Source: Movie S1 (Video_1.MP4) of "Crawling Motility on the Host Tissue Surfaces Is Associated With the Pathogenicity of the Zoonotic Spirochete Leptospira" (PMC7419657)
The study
The authors add pathogenic or non-pathogenic strains of the spirochete Leptospira to cultured kidney cells from six mammals (rat, dog, monkey, mouse, cow, human) and track single bacteria by microscopy to compare how they behave on the cell layer.

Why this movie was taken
It shows the basic co-culture preparation used for tracking. The bacteria are the pathogenic L. interrogans serovar Icterohaemorrhagiae, constitutively expressing green fluorescent protein (GFP) from a plasmid. The host cells are a confluent layer of the rat kidney epithelial line NRK-52E; no separate dye for them is described. Bacteria were incubated with the layer for 1 h at 37°C before observation. One panel, epi-fluorescence shown in greyscale, 40× objective. The camera recorded at 30 frames per second; the playback rate relative to real time is not stated. No clock or scale bar is visible in the frames seen. The yellow text is a title label.

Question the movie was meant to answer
Can individual bacteria be seen and followed among the kidney cells, and what does each one do over time?

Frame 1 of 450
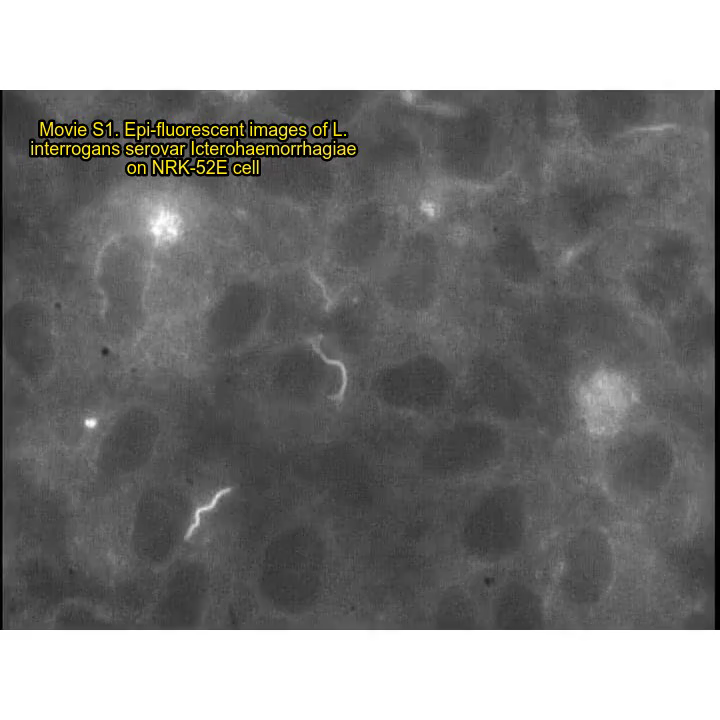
Pathogenic leptospires are meeting the kind of surface they colonise in a reservoir host: a layer of rat kidney tubule epithelium. Each bacterium is a thin, flexible helix with one flagellum anchored near each end, inside the periplasm. From other work, rotating these flagella bends the ends into spiral or hook shapes and rolls the cell body, letting the bacterium swim through liquid or crawl while adhesins on its outer membrane grip a surface. At any moment a bacterium may therefore be swimming free, attached and crawling, or attached and stationary. The balance between these states probably affects how far it spreads over the epithelium and whether it reaches cell junctions, and following single bacteria can reveal it.

After an hour together, several GFP-expressing leptospires lie among the kidney cells. One is sharply focused and wavy beside a nucleus; another is strongly curved, with a hook-like end that would fit flagellar bending. Fainter, blurred filaments probably lie at other depths. The NRK-52E layer looks continuous: unstained nuclei appear as dark ovals within weakly glowing cytoplasm, probably autofluorescence. The compact bright patches could be clumped bacteria, rounded cells or debris. One frame cannot show which bacteria are attached or moving, or whether any are inside cells.

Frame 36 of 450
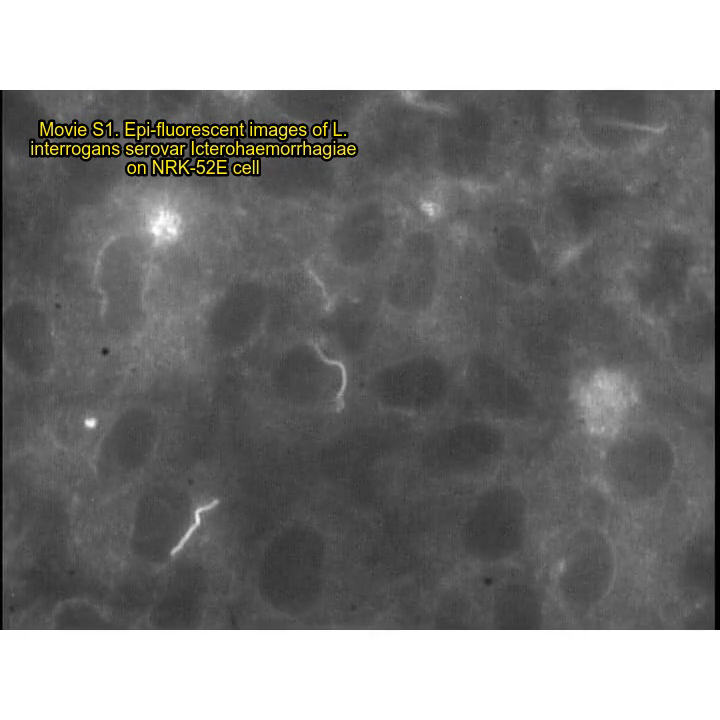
Two leptospires are now creeping back and forth on the epithelium, while others stay put. The sharply focused one slides lengthwise past its neighbouring nucleus by about a third of its body length, slows, then backs up slightly. The curved one advances, then retreats almost to its starting place. Its bend stays near the same nuclear edge as the body slides, so cell contours or local adhesion may be guiding it.

Short, axial travel with reversals fits crawling, in which flagella roll the body while adhesins repeatedly bind and release. A reversal would reflect changed flagellar rotation, which the GFP cannot show; the changing end shapes are consistent with it. Confined swimming close to the cells remains possible. Stage drift or bulk flow is unlikely, because nuclei and nearby filaments hold position; the filament just above the curved bacterium barely moves, so it is probably firmly attached. The compact patches also remain in place.

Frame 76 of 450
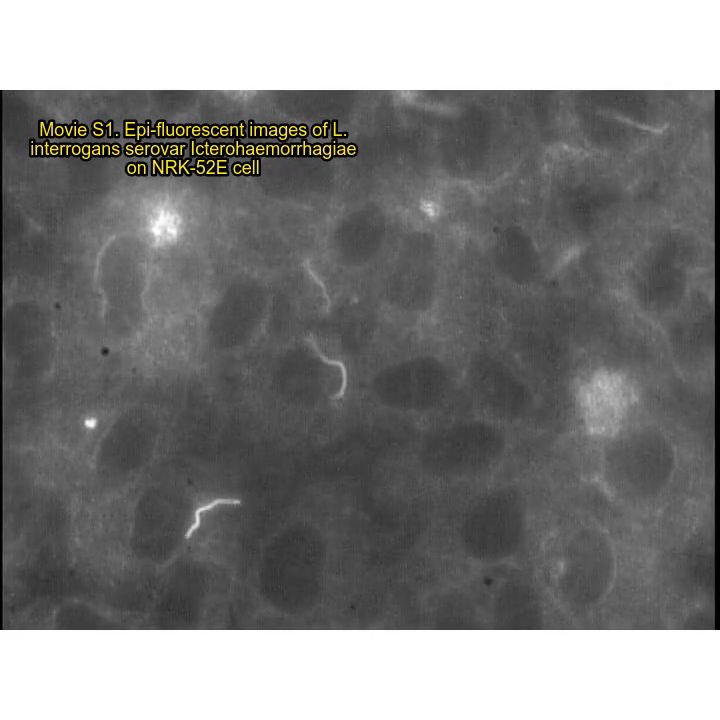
The sharply focused leptospire pauses, backs up slightly, then moves forward by roughly a third of its body length, so crawling here comes in bursts. Most of that advance falls in the last third of the interval. Its sharp kink stays beside the same nuclear edge while the body slides through it, and the leading part turns outward beyond the bend. A bend built into the cell would travel with it, so the bacterium is probably following the local relief or adhesive sites of the host surface, its flexible cylinder bending to fit.

The curved leptospire is restless over a still shorter track. It edges back and forth by about a tenth to a fifth of its length, reversing more than once, then slides up a short way late on, its bend remaining at its own nucleus as the trailing end curls inward. Reversals too small to move the cell on would keep it on the same patch of surface. The filament above it stays in place, consistent with firm attachment.

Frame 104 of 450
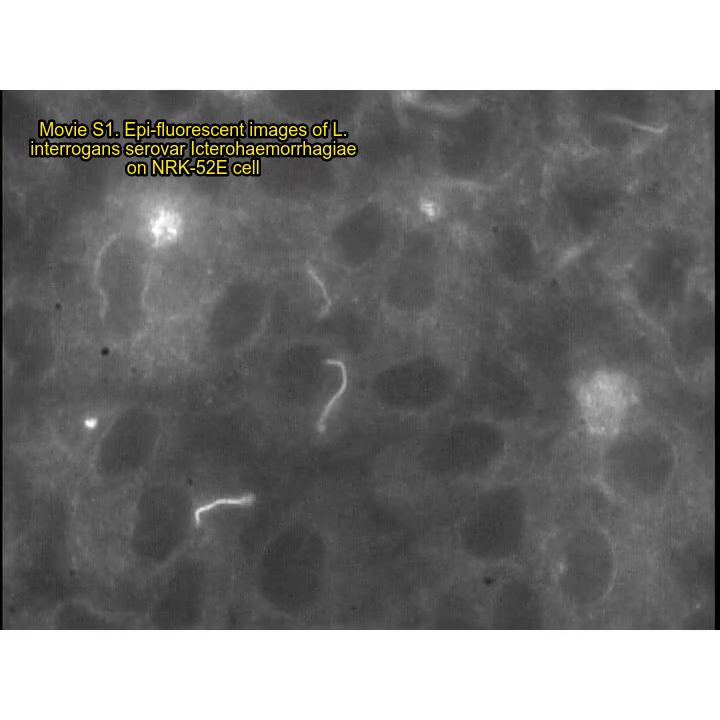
The curved leptospire reverses and makes its longest run so far. It first backs up a little, then slides the other way by roughly half its body length, curling past its nucleus. Its broad, blurred end switches with direction: the upper end is thickened before the reversal, the lower end after it. In free-swimming *Leptospira*, the leading end forms a spiral that gyrates rapidly while the trailing end is hooked, so this switch probably reflects coordinated reversal of the two flagellar motors. An end lifting out of focus could look similar.

The sharply focused bacterium moves forward early, then stalls, slips back and recovers slightly. Its leading end flares even during this stall, suggesting that the flagellum keeps turning while adhesion or an obstacle limits progress. Both bodies still slide through bends that stay beside their nuclei, supporting guidance by the host surface. The neighbouring filament remains in place, so the two bacteria are moving independently rather than being carried by flow.

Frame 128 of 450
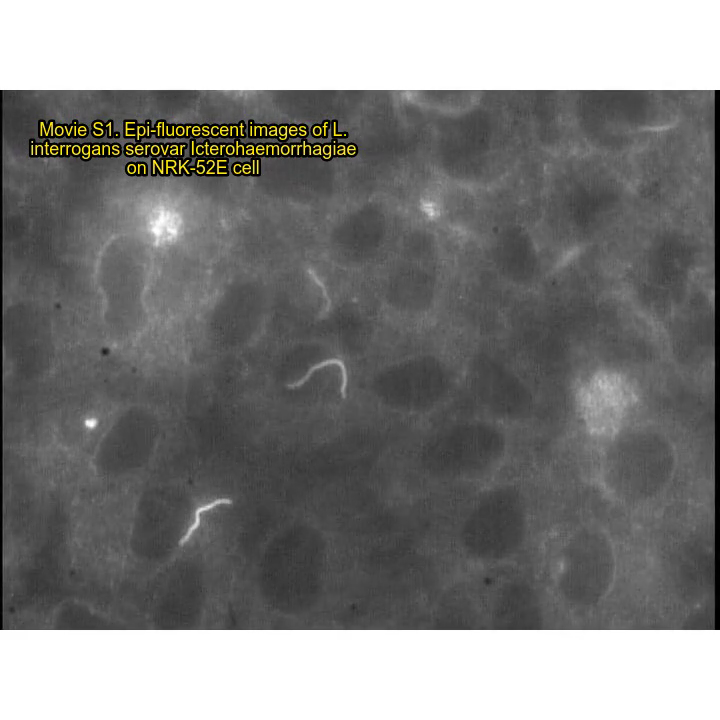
Both crawling leptospires reverse and retrace their paths, only a few frames apart but each with its own rhythm, so each probably switches its own flagellar motors. The curved one turns back at once, sliding up and around its nucleus by roughly half a body length, fast at first and then nearly stalling. The sharply focused one first nudges outward, its far end still flared, then reverses about a quarter of the way through the interval and backs steadily along its nuclear edge by nearly half its length.

That flare disappears once the end becomes trailing, consistent with a gyrating leading spiral giving way to another end shape. The new leading end stays thin, however, and the curved bacterium's lower end remains broad early in its retreat, so end thickness is a less reliable guide to direction than I suggested earlier.

Each body bends again at the same spots by its nucleus, strengthening the case for surface guidance. Such back-and-forth crawling yields little net spread. The filament above stays put, while a distant one near the layer's edge of view shifts and shortens, either moving or leaving focus.

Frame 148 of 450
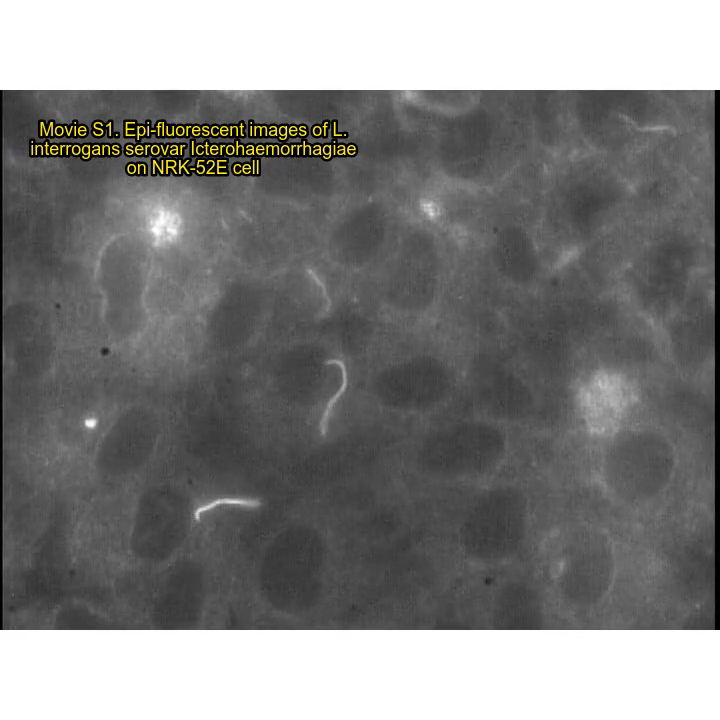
Both crawling leptospires reverse again and slide back out along the paths they had just retraced, so they are still shuttling over short tracks on the epithelium. The curved one moves fairly steadily, slipping around its nucleus by somewhat under half a body length. The sharply focused one holds still, makes a quick advance, pauses, then creeps on, ending about a third of a body length farther from its nucleus. These different rhythms suggest local control, with each cell's motor output and grip on the surface setting its pace.

The focused bacterium's outer end broadens again once it leads, as it did on its previous outward run, which fits a gyrating leading spiral. The curved one's leading end blurs early but sharpens while still advancing, so end shape remains an uncertain cue. Both bodies again bend at the same places, even as the focused cell's trailing end nears its kink. The filament above stays put; the distant one now shows more of its length, through movement or a change in depth.

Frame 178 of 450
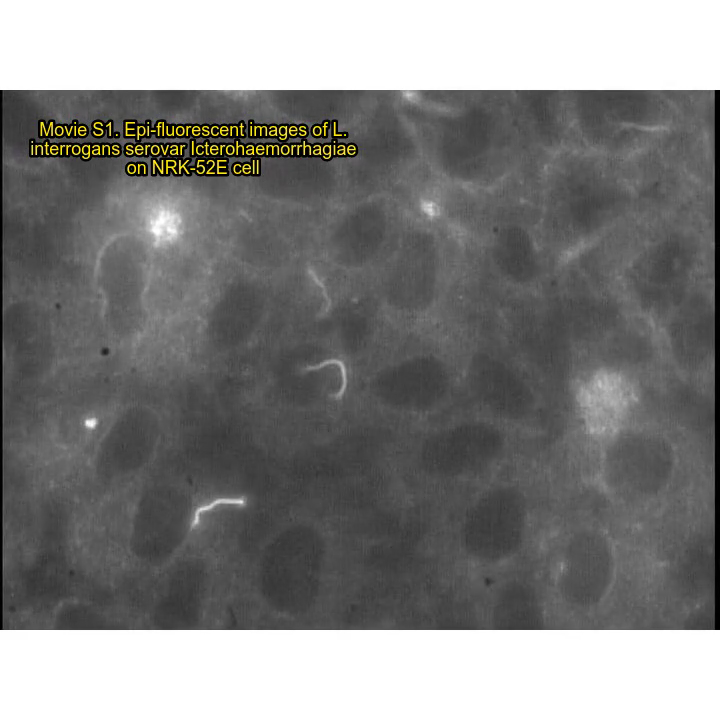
Both crawling leptospires turn back toward their nuclei, again on separate schedules. The curved one slides up and around its nucleus by roughly half a body length, briefly slips back down, then recovers its advance. Its leading end now overlies the nucleus, although this image cannot tell above from below.

The sharply focused bacterium first backs slightly, then noses outward and stalls. During the stall its outer end swells into a bright, broad tip while the visible body shortens. The flagellum is probably still winding that end into a spiral, or lifting it toward the viewer, while adhesion or an obstacle holds it. It then retreats along the nuclear edge, and the tip becomes compact as it trails.

The focused cell's kink largely straightens once its tail has slid up to that spot, and reforms when the tail moves back through. This is the strongest sign so far that the host surface, not a fixed body bend, shapes the path. The filament above remains anchored.

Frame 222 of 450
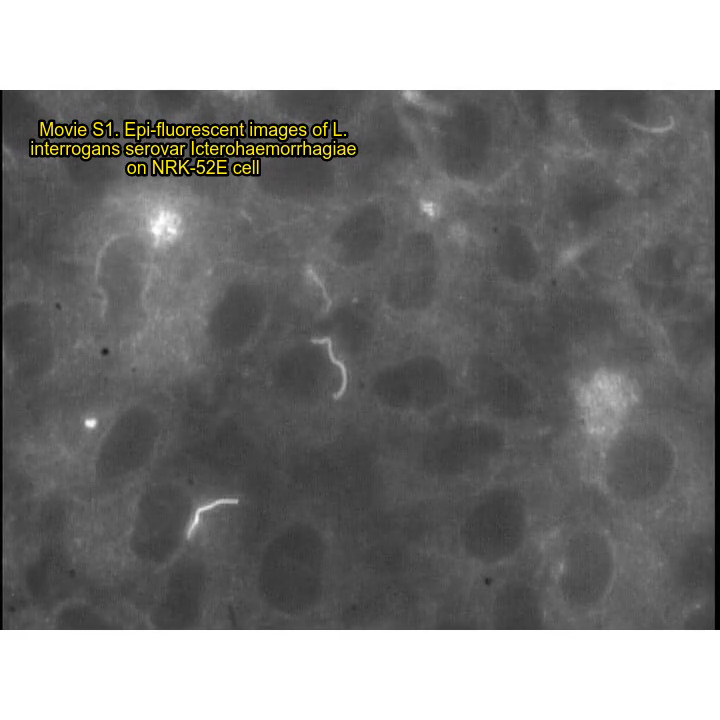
The curved leptospire leaves its usual track. It first slips back, then runs outward by about half a body length, pulling its upper end off the nucleus, and pauses. When it reverses, that end no longer curls over the nucleus; it heads toward the anchored filament and then turns sharply aside, while the rest still bends at the familiar nuclear edge. My guidance reading therefore needs loosening: the surface probably constrains the trailing body, but the flexible, probably gyrating leading end can meet new adhesive sites and set a new course. That would let repeated reversals sample more of the epithelium.

The sharply focused cell backs along its nucleus, runs outward again, then retreats. Its inner end thickens while leading inward, and its outer end broadens and bends while leading outward, restoring some support for a spiral leading end, though focus remains a caveat.

The distant leptospire shifts slightly and curls one end into a hook, so it too is probably motile. The filament above stays in place.

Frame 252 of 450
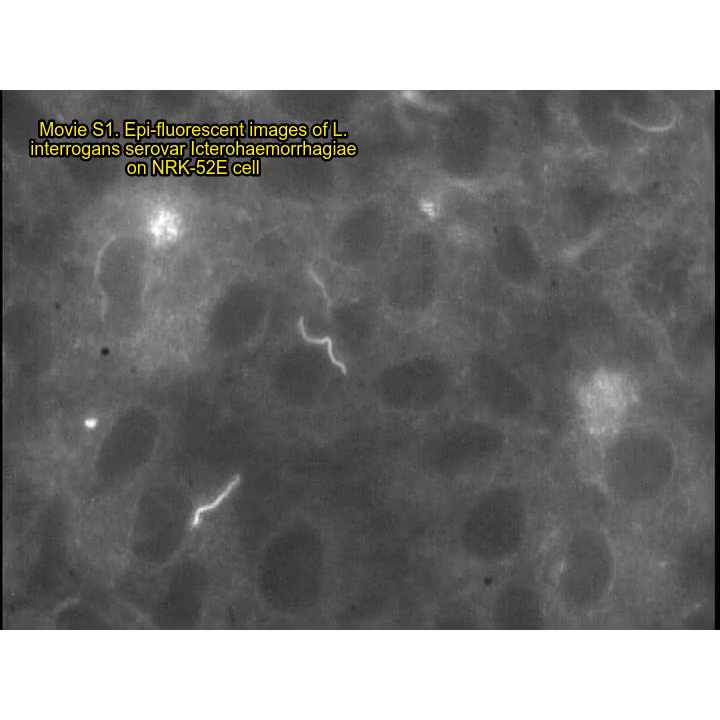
Both crawling leptospires are now on new headings, so the rerouting I described for the curved one is not unique to it. The sharply focused cell first backs along its nuclear edge by roughly a third of its length, then reverses midway and runs outward again. Its kink stays beside the nucleus, but its leading end now points well away from its previous outward course. Reversal followed by reorientation of a flexible, probably gyrating end would let the bacterium explore fresh surface while its trailing body stays guided by the cell contour.

The curved leptospire extends its detour: its leading end turns up beside the anchored filament, then almost stalls. Late on, its trailing end draws up while the front barely moves, and the lower body becomes wavier. Adhesion or an obstacle may be holding the front while the rear still pushes. The anchored filament keeps its position; its lower end looks slightly longer, perhaps because it lies flatter.

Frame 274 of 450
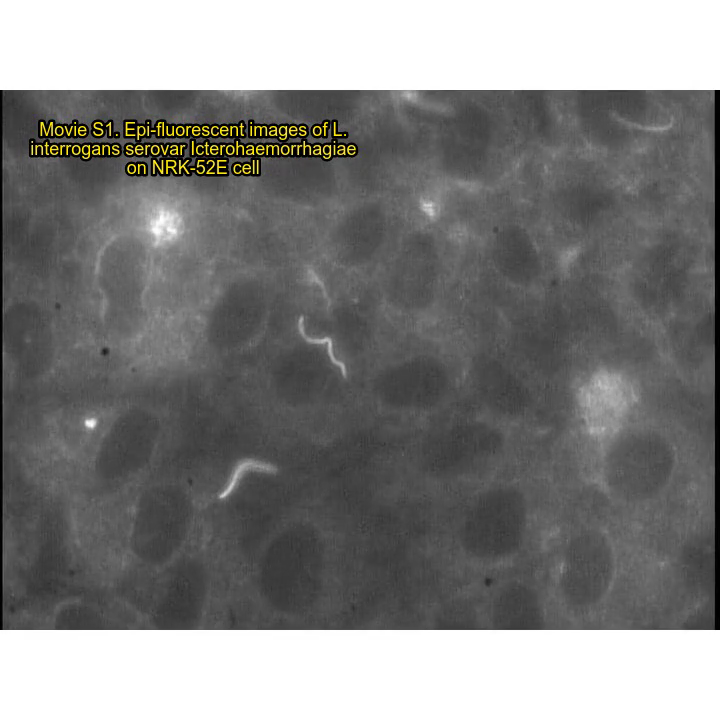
The sharply focused leptospire breaks out of its shuttle and leaves the nuclear edge altogether. It crawls outward by a little over half a body length, slowly at first and faster at the end. Its kink straightens as the tail passes the nucleus, which again argues against a fixed body bend. The front then turns sharply aside, and the body begins feeding around this new bend in open cytoplasm. Nuclear relief is therefore not the only thing that steers it; new adhesive sites, a cell border or an obstacle could redirect the tip.

The front blurs to about twice its former width, and the blur spreads back to mid-body as the cell advances, while the tail, the curved bacterium and the host cells stay as sharp as before. A gyrating end alone would not broaden half the body, so the front has probably moved to a different height, by following the relief of the layer or by lifting from it.

The curved leptospire scarcely moves and keeps its wavy shape beside the anchored filament, so its stall persists, probably through adhesion. One bacterium can thus travel while another is held on the same layer. Several dim filaments fade or shorten, perhaps by tilting.

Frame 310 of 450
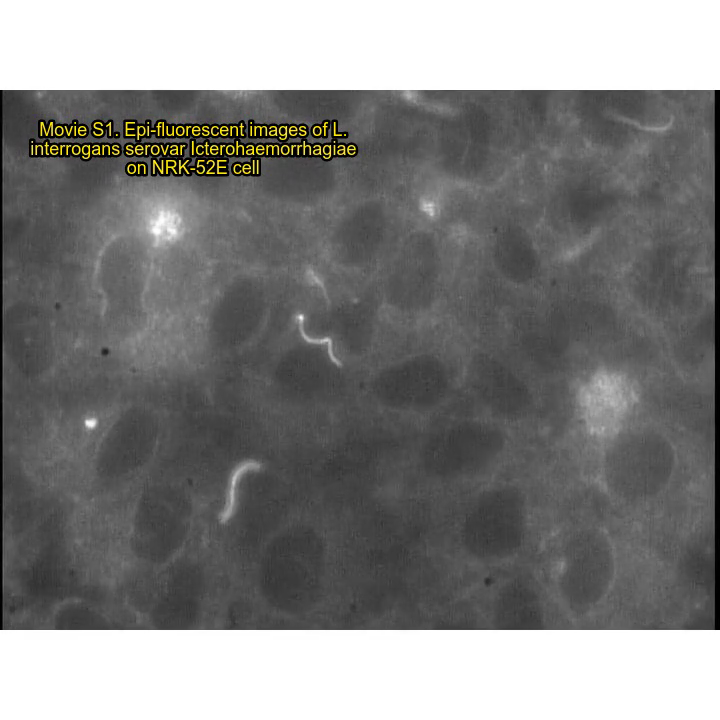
The sharply focused leptospire goes back to shuttling, now over its new course. It advances a little, backs up, then advances again, feeding its front around the bend until the body forms an arch. It then reverses and retreats by about half a body length, faster toward the end. Its new leading end heads down more steeply than on the retreat just before. The bend stays in place while the body slides through it, so even away from the nuclear edge something local, perhaps adhesive sites or cell relief, guides the trailing part while the tip picks the heading.

The blur also belongs to the place. Body beyond the bend is broad, and sections that slide back on the nuclear side become thin again, while the curved bacterium stays sharp. The track therefore probably changes height here, though up or down cannot be told.

The curved leptospire draws its rear up early, then stalls again. Its front stays put but becomes a compact bright tip, so the end is probably coiling tightly or tilting along the line of sight while adhesion or an obstacle holds it; whether it is entering a cell or junction cannot be told.

The anchored filament keeps its place, but its upper end broadens and brightens as its lower half fades, perhaps by tilting. A dim patch on the far side of the layer lengthens into a filament, so it is probably another leptospire changing tilt or depth.

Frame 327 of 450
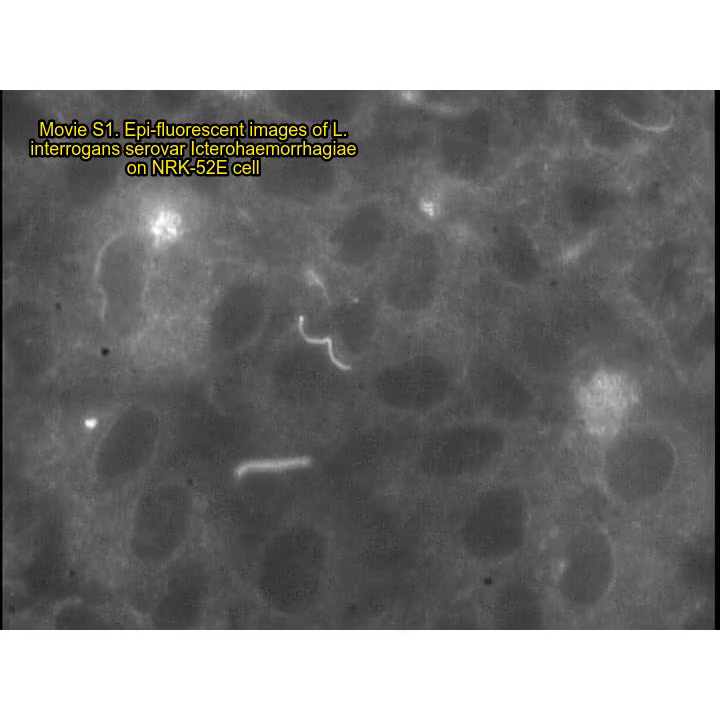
The sharply focused leptospire reverses again and makes one of its longest runs, crawling outward by about two-thirds of a body length without a clear stall. Its arched body feeds through the bend, which holds its place on the layer, and straightens as the rear draws up to it. By the end the bacterium is almost a straight rod over open cytoplasm, with only a short bent tail, and nearly its whole length is now blurred, so it has probably all moved to the new height. The straightening is further evidence that the arch was imposed locally, by adhesive sites or cell relief, although the bent tail could also be the hook of a trailing end. The run continues along the new course, so shuttling here does produce net displacement from the nucleus.

The curved leptospire's front remains beside the anchored filament, but its compact tip dims early and its rear extends slightly. The end has probably uncoiled or tilted back into focus with a small backward slip, so that bright tip was temporary and gives no support for entry into a cell. The anchored filament stays put.

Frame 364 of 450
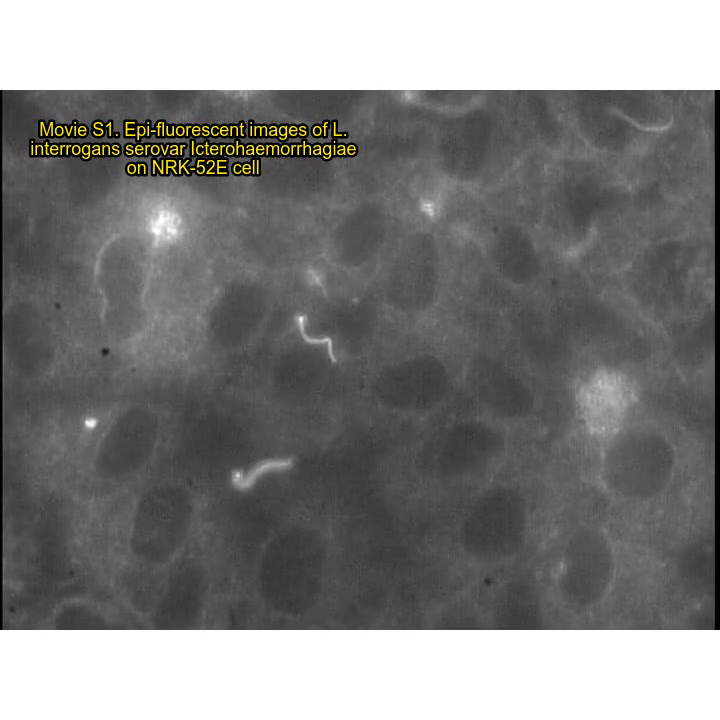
The sharply focused leptospire finishes its outward run, slows almost to a halt, then reverses, so the gain in distance I described is partly given back. It advances about a third of a body length, then retreats somewhat over half a length, faster late on. Its bent tail straightens completely while still trailing, which favours a bend imposed by the local surface over a trailing-end hook. On the retreat, the body bows again near that spot, but the new leading tip curls up into a compact bright hook, probably the flagellum winding the end into a spiral or tilting it along the line of sight. The whole body remains blurred, so it is still at its new height.

The curved leptospire holds still for most of the interval, then draws up its rear while its front stays beside the anchored filament and its tip brightens. This repeats its earlier episode, fitting intermittent pushing against a held or obstructed front; it probably remains motile despite little net travel. It also stays sharp, as do the host cells, so no general focus change explains the other bacterium's blur. The distant dim filament bows, perhaps flexing.

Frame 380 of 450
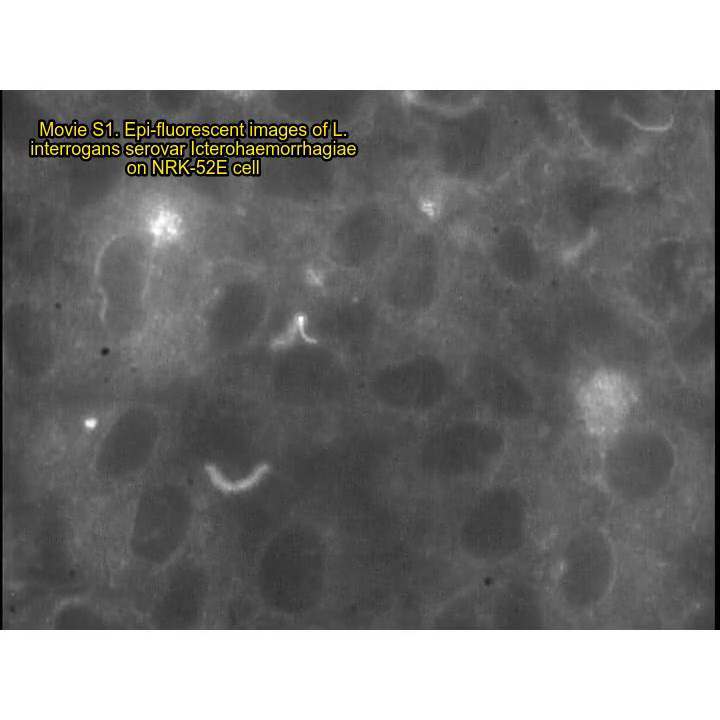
The curved leptospire breaks its stall: its front pushes past the bright tip and folds back sharply toward the neighbouring nuclei. The rear slides forward by roughly a third of its length, its kink straightening as the tail passes, while a blurred front section lengthens on the far side of the tip. The bright spot stays in place and becomes the apex of a hairpin. Earlier I left coiling or tilting open; bright body steeply angled along the line of sight now seems likelier. The blurred front is probably at another depth or gyrating, and cannot be placed above, beneath or inside a cell.

The sharply focused leptospire continues its retreat. Its hooked leading end holds briefly, then opens and extends along a new heading as the tail follows by about a third of its length. The body becomes a shallow arch whose lowest point stays nearly fixed, again fitting sliding through a locally imposed bend. The hook was therefore temporary, probably a flagellar end shape, and the flexible tip found another course. The anchored filament stays put.

